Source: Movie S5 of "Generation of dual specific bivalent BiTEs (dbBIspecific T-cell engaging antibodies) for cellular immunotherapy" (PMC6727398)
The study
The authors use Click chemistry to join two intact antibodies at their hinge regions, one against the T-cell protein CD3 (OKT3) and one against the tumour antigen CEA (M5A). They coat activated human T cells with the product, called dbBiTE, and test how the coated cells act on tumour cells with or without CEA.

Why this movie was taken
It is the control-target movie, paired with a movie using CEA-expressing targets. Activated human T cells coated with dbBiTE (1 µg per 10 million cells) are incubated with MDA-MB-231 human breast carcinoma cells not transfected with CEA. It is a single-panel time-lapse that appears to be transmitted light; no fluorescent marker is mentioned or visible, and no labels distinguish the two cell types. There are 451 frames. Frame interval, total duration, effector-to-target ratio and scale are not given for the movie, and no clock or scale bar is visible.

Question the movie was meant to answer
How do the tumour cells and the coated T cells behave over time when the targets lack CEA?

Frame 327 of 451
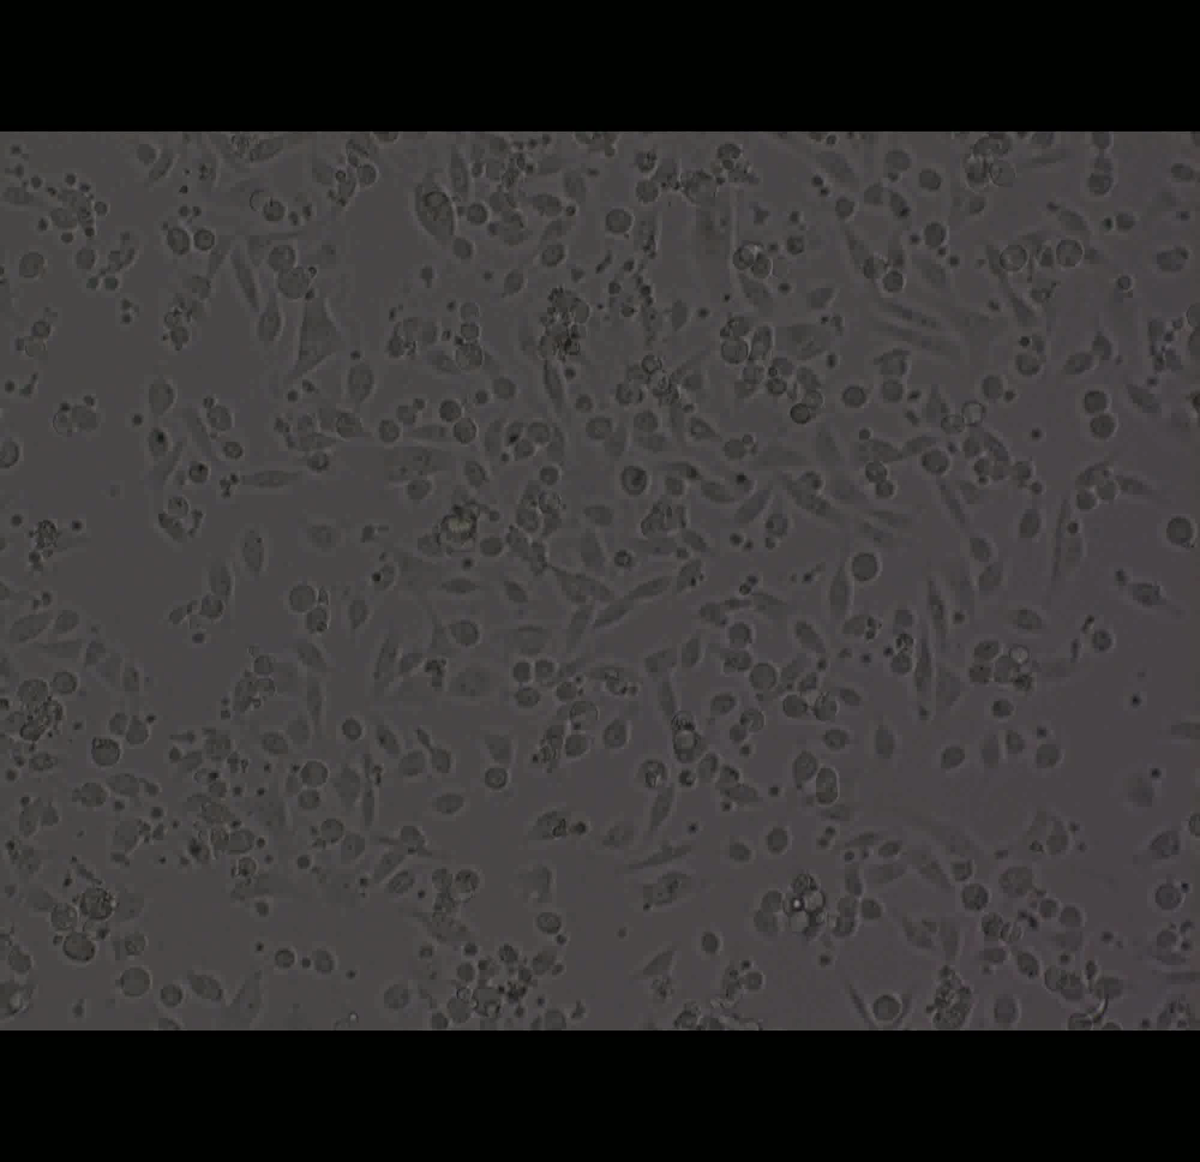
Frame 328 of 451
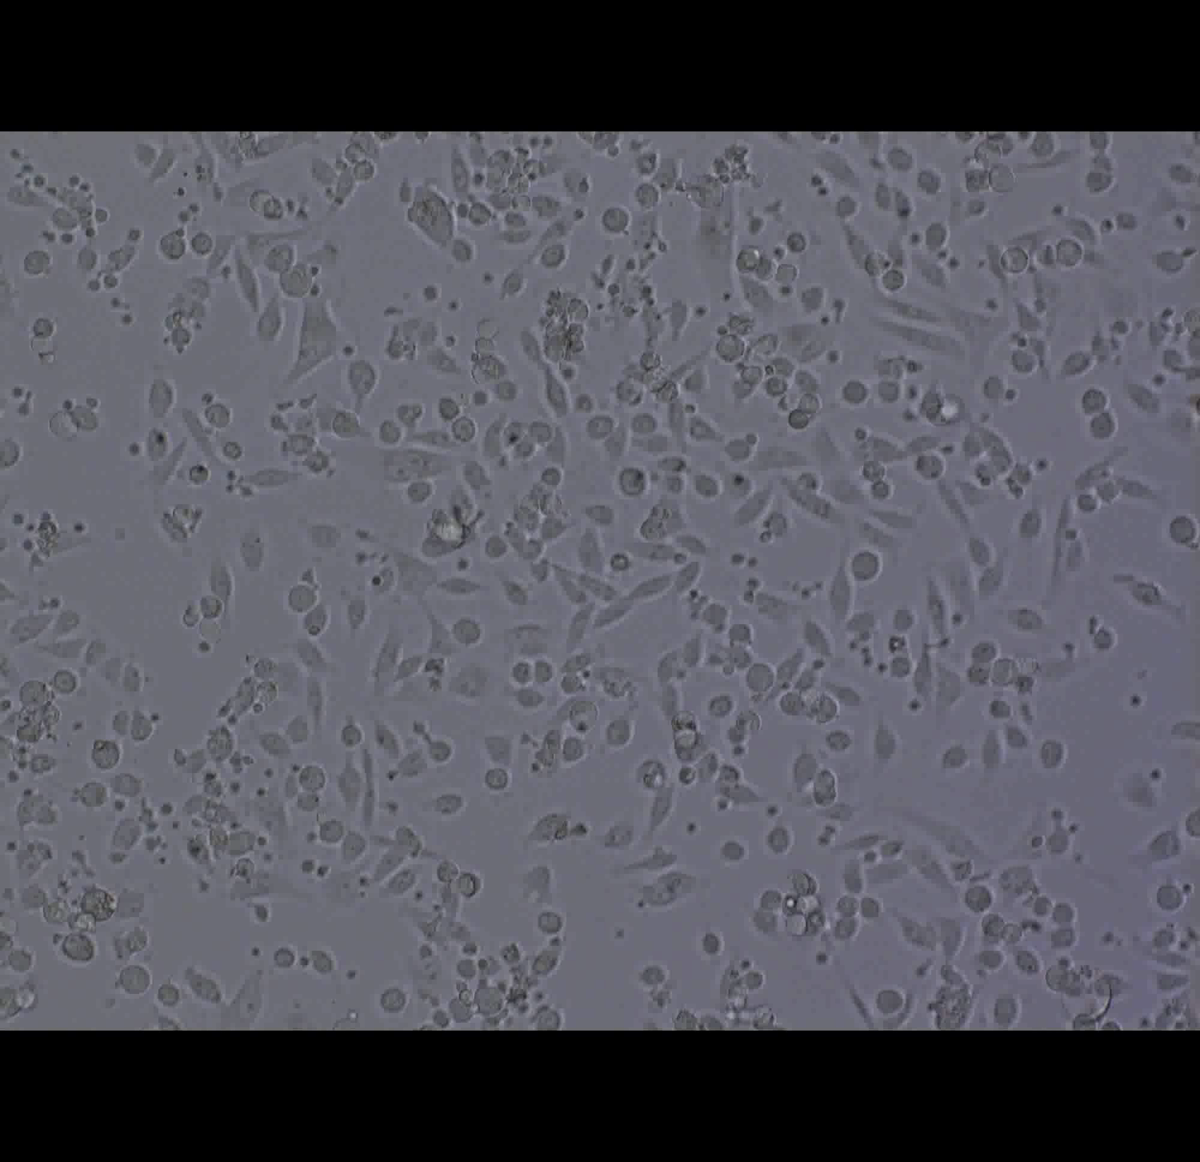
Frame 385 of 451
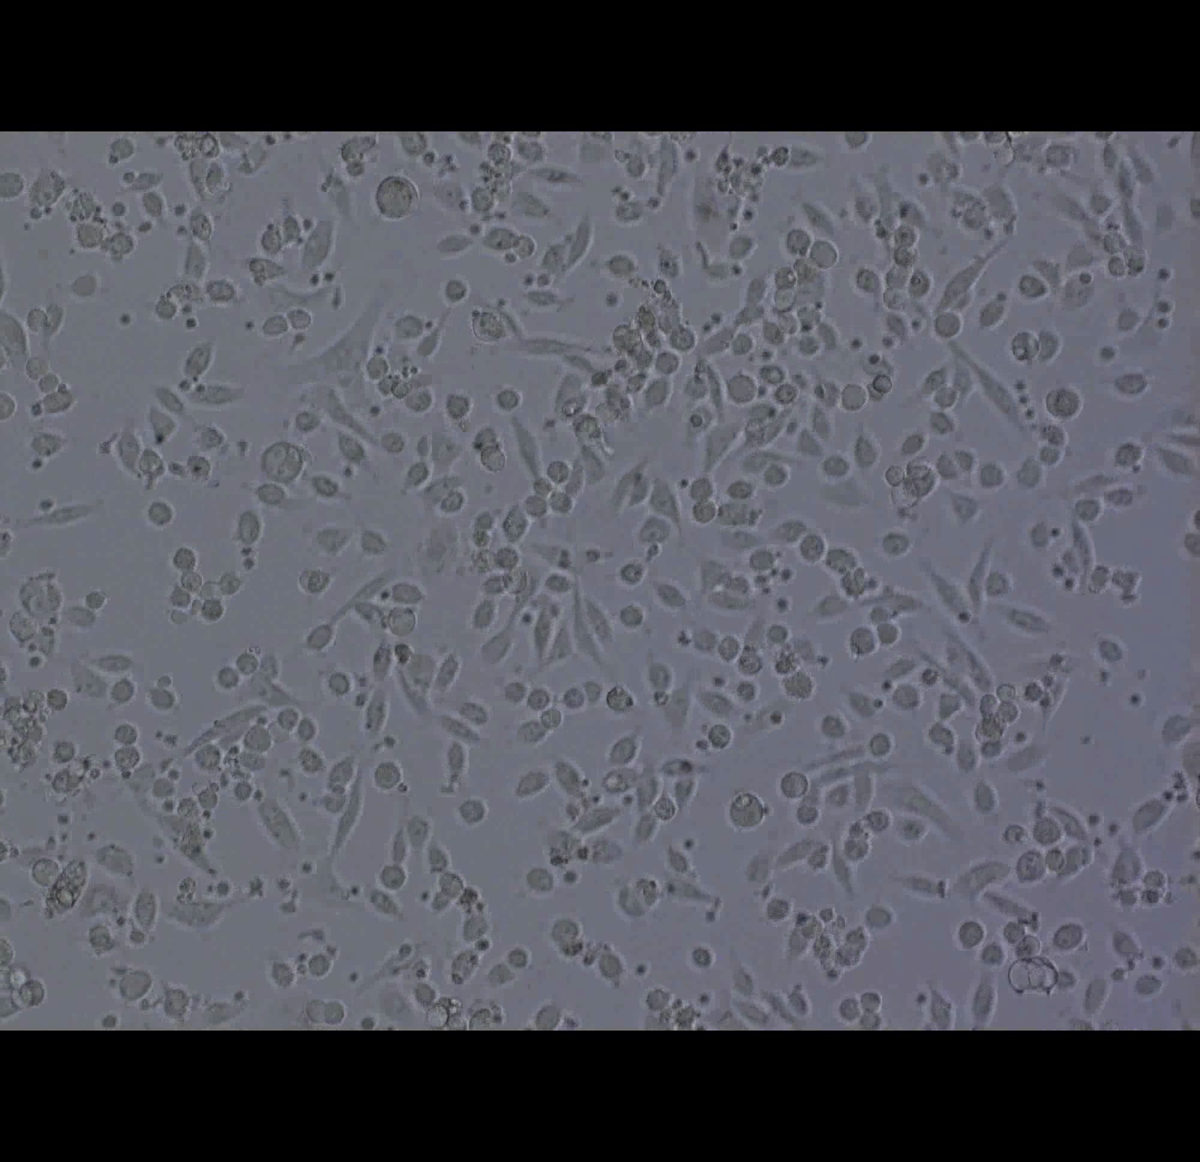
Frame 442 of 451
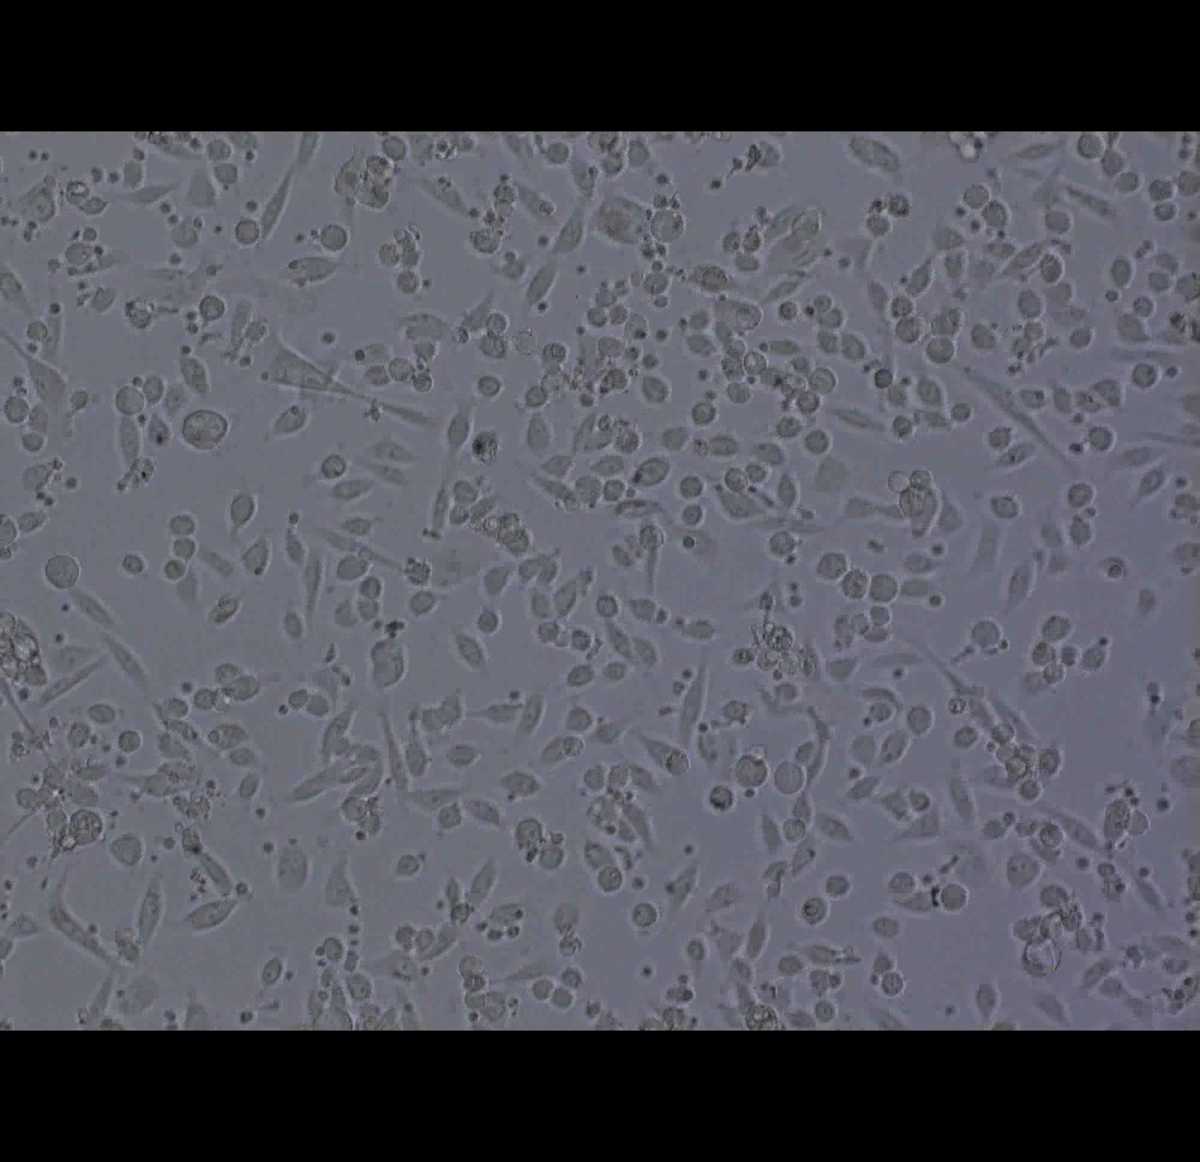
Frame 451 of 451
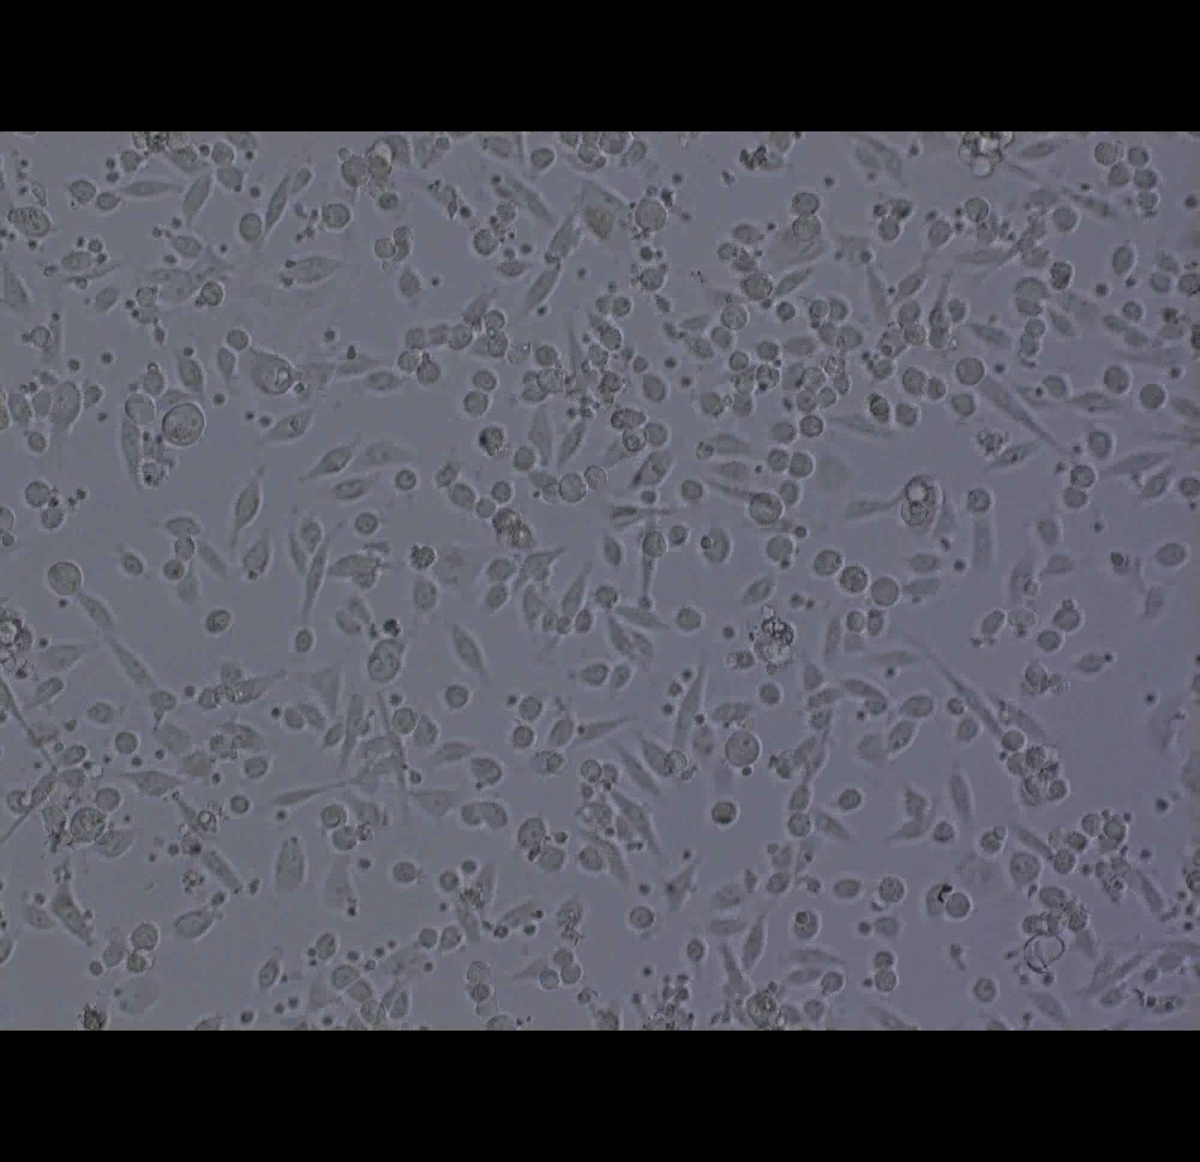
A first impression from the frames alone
Slow candidate for one cell taking in another. Seen: a cluster of clear round bodies on a darker cell stays near one place in every sampled frame from 361 to 442, while neighbours rearrange. Fewer bodies project by 438-442, and at 451 a clear sphere lies within the outline of a cell with a tapered process. The notes report only the final step; the long build-up is new. Established: entosis internalises a rounded living cell through its own Rho/ROCK contractility. Inference: prolonged docking followed by enclosure fits entosis or uptake of a dying cell better than chance overlap, but a vacuole or a cell lying on top remains possible.

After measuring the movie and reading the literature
Apparent swallowed tumour cell cannot be confirmed
A clear round cell seems to be swallowed by a tumour cell in the last four frames, but depth was never recorded, and the one other free-standing clear cell in the movie that looked equally enclosed came back out, settled and spread.

The tests that would settle this, depth sections, two-colour membranes, ROCK inhibition and later frames, do not exist here. What the pixels show is narrower than the claim.

In one object, at frames 448-451, a clear sphere moves about 16 px from the edge of a three-body clump to a place inside the outline of a tapered cell. The zone 4-7 px outside its rim goes from about 0.4 dark to 0.85-0.96, and the rim darkens from about -15 to -28 or -29, with a weaker fit of -17.6 at 450. Field position and sharpness are steady. Frame 448 coincides with a probable codec keyframe, so fine edges there are less secure.

The claimed slow build-up fails. The clump exchanges members in 361-404, some of its bodies are dark, and identity is ambiguous at 403-404. From 424 to 447 the same three bodies stay, with overlap that comes and goes. The tapered cell joins only at about 424-430.

I searched every frame from 301 to 451 for enclosed spheres. Nine tracks appeared; after removing four border errors, one clump and one edge overlap, three tracks from two objects remained. One is the candidate, cut off by the end of the movie. The other, 1 of 1 that could be followed onward, reversed: its rim was as complete and dark in 321-322, then it protruded, separated by 349-352, darkened, and spread in 367-385. This meets the reader's refutation for that object, and shows that the look is no proof of lasting uptake. It does not prove overlap. The control host was round with a thick ring in 320-326, which a transient cell-in-cell pair would also give, and the sphere is hard to follow in 331-333. I therefore lowered stacking to about 50%, with transient entry 22% and phagocytic uptake 17%. Cause and mechanism are untested, and the claim covers two objects only.

The source paper does not report this in the parts examined: text searches, cytotoxicity Methods, Fig 4, Fig S4 and supplementary text. Movie S4 gave no interpretable repeat. The nearest work opened, PMC9489212, already describes transient cell-in-cell structures in human breast tumour lines with activated allogeneic T cells. Engulfment of neighbours by breast tumour cells is also in print. If entry were proved, only the CEA-negative, antibody-coated setting would be left as new. I score it low.

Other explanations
1. Transient cell-in-cell entry, including entosis or the T-cell-induced form (about 22%). FOR: rounded tumour-sized body; signet-like control in 320-326 followed by release of a cell that spreads; PMC9489212 describes reversible structures in this kind of co-culture. AGAINST: no depth, no membrane, no ROCK test; candidate seen for only four frames.
2. Phagocytic uptake or cannibalism (about 17%). FOR: a tapered cell arrives at 424-430 and its edge arches over the sphere in 447-451, like the overtopping in PMC9632905. AGAINST: no digestion or shrinkage recorded; whether the sphere is alive is unknown.
3. Vacuole arising inside the host (about 4%). AGAINST: the clear sphere is visible outside the larger bodies through 418-447. This rules against it for the candidate only.
4. T cell entering a tumour cell (about 2%). AGAINST: the sphere is about 20 px, roughly twice the small dark bodies presumed to be T cells (judged by eye; no label).
5. Codec artefact (about 5%). FOR: 448 looks like a keyframe. AGAINST: the sphere moves on and stays surrounded in 449-451.

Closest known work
NEAREST: PMC9489212 (eLife 2022; opened). Same: human tumour lines with pre-activated allogeneic T cells; the vast majority of surviving breast, colon and melanoma tumour cells form transient cell-in-cell structures that form and dissolve; ROCK inhibition almost abolishes them in its models; MDA-MB-231 with allogeneic T cells appears in a phospho-STAT3 panel. Differs: labels, confocal and electron microscopy, overnight counts, no bispecific antibody coating. Left as new, if entry were proved: only the CEA-negative, antibody-coated setting.
PMC9632905 (PLoS Biol 2022; passages opened). Same: contact, overtopping and internalisation by breast tumour cells over hours. Differs: doxorubicin-senescent MCF-7; internalisation shown.
PMC3409234 (PLoS One 2012; passages opened). Same: breast tumour cell wraps a neighbour and may release it. Differs: MDA-MB-468 forced to express LIP, two-colour imaging.
PMC5505699 (eLife 2017; abstract seen in a check, word search for MDA without match). Same: entosis in adherent culture. Differs: mitosis-driven, epithelial cells.

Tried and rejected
Brightest/darkest-spot tracking jumped between sphere and halos. Rim fits can lock onto a neighbour (425, 435, 446, 450) and are not over-read. A sampled detector found the candidate as the only strict main-movie match (3 hits, all at 449-451), but sampled too sparsely and its S4 hits were mostly clumps. A first every-frame run returned no output; a repeat over 301-451 worked and found both visible cases. Frames before 301 were searched only every fifth frame from 200. A possible enclosure at (534,510), frame 325, was packed neighbours; a dark-ringed body at (855,457) stayed ringed in a clump through 200-223 and neither supports nor refutes reversal. Lytic death at 403-404 was dropped: identity there is ambiguous and the control body went from clear to dark on settling.

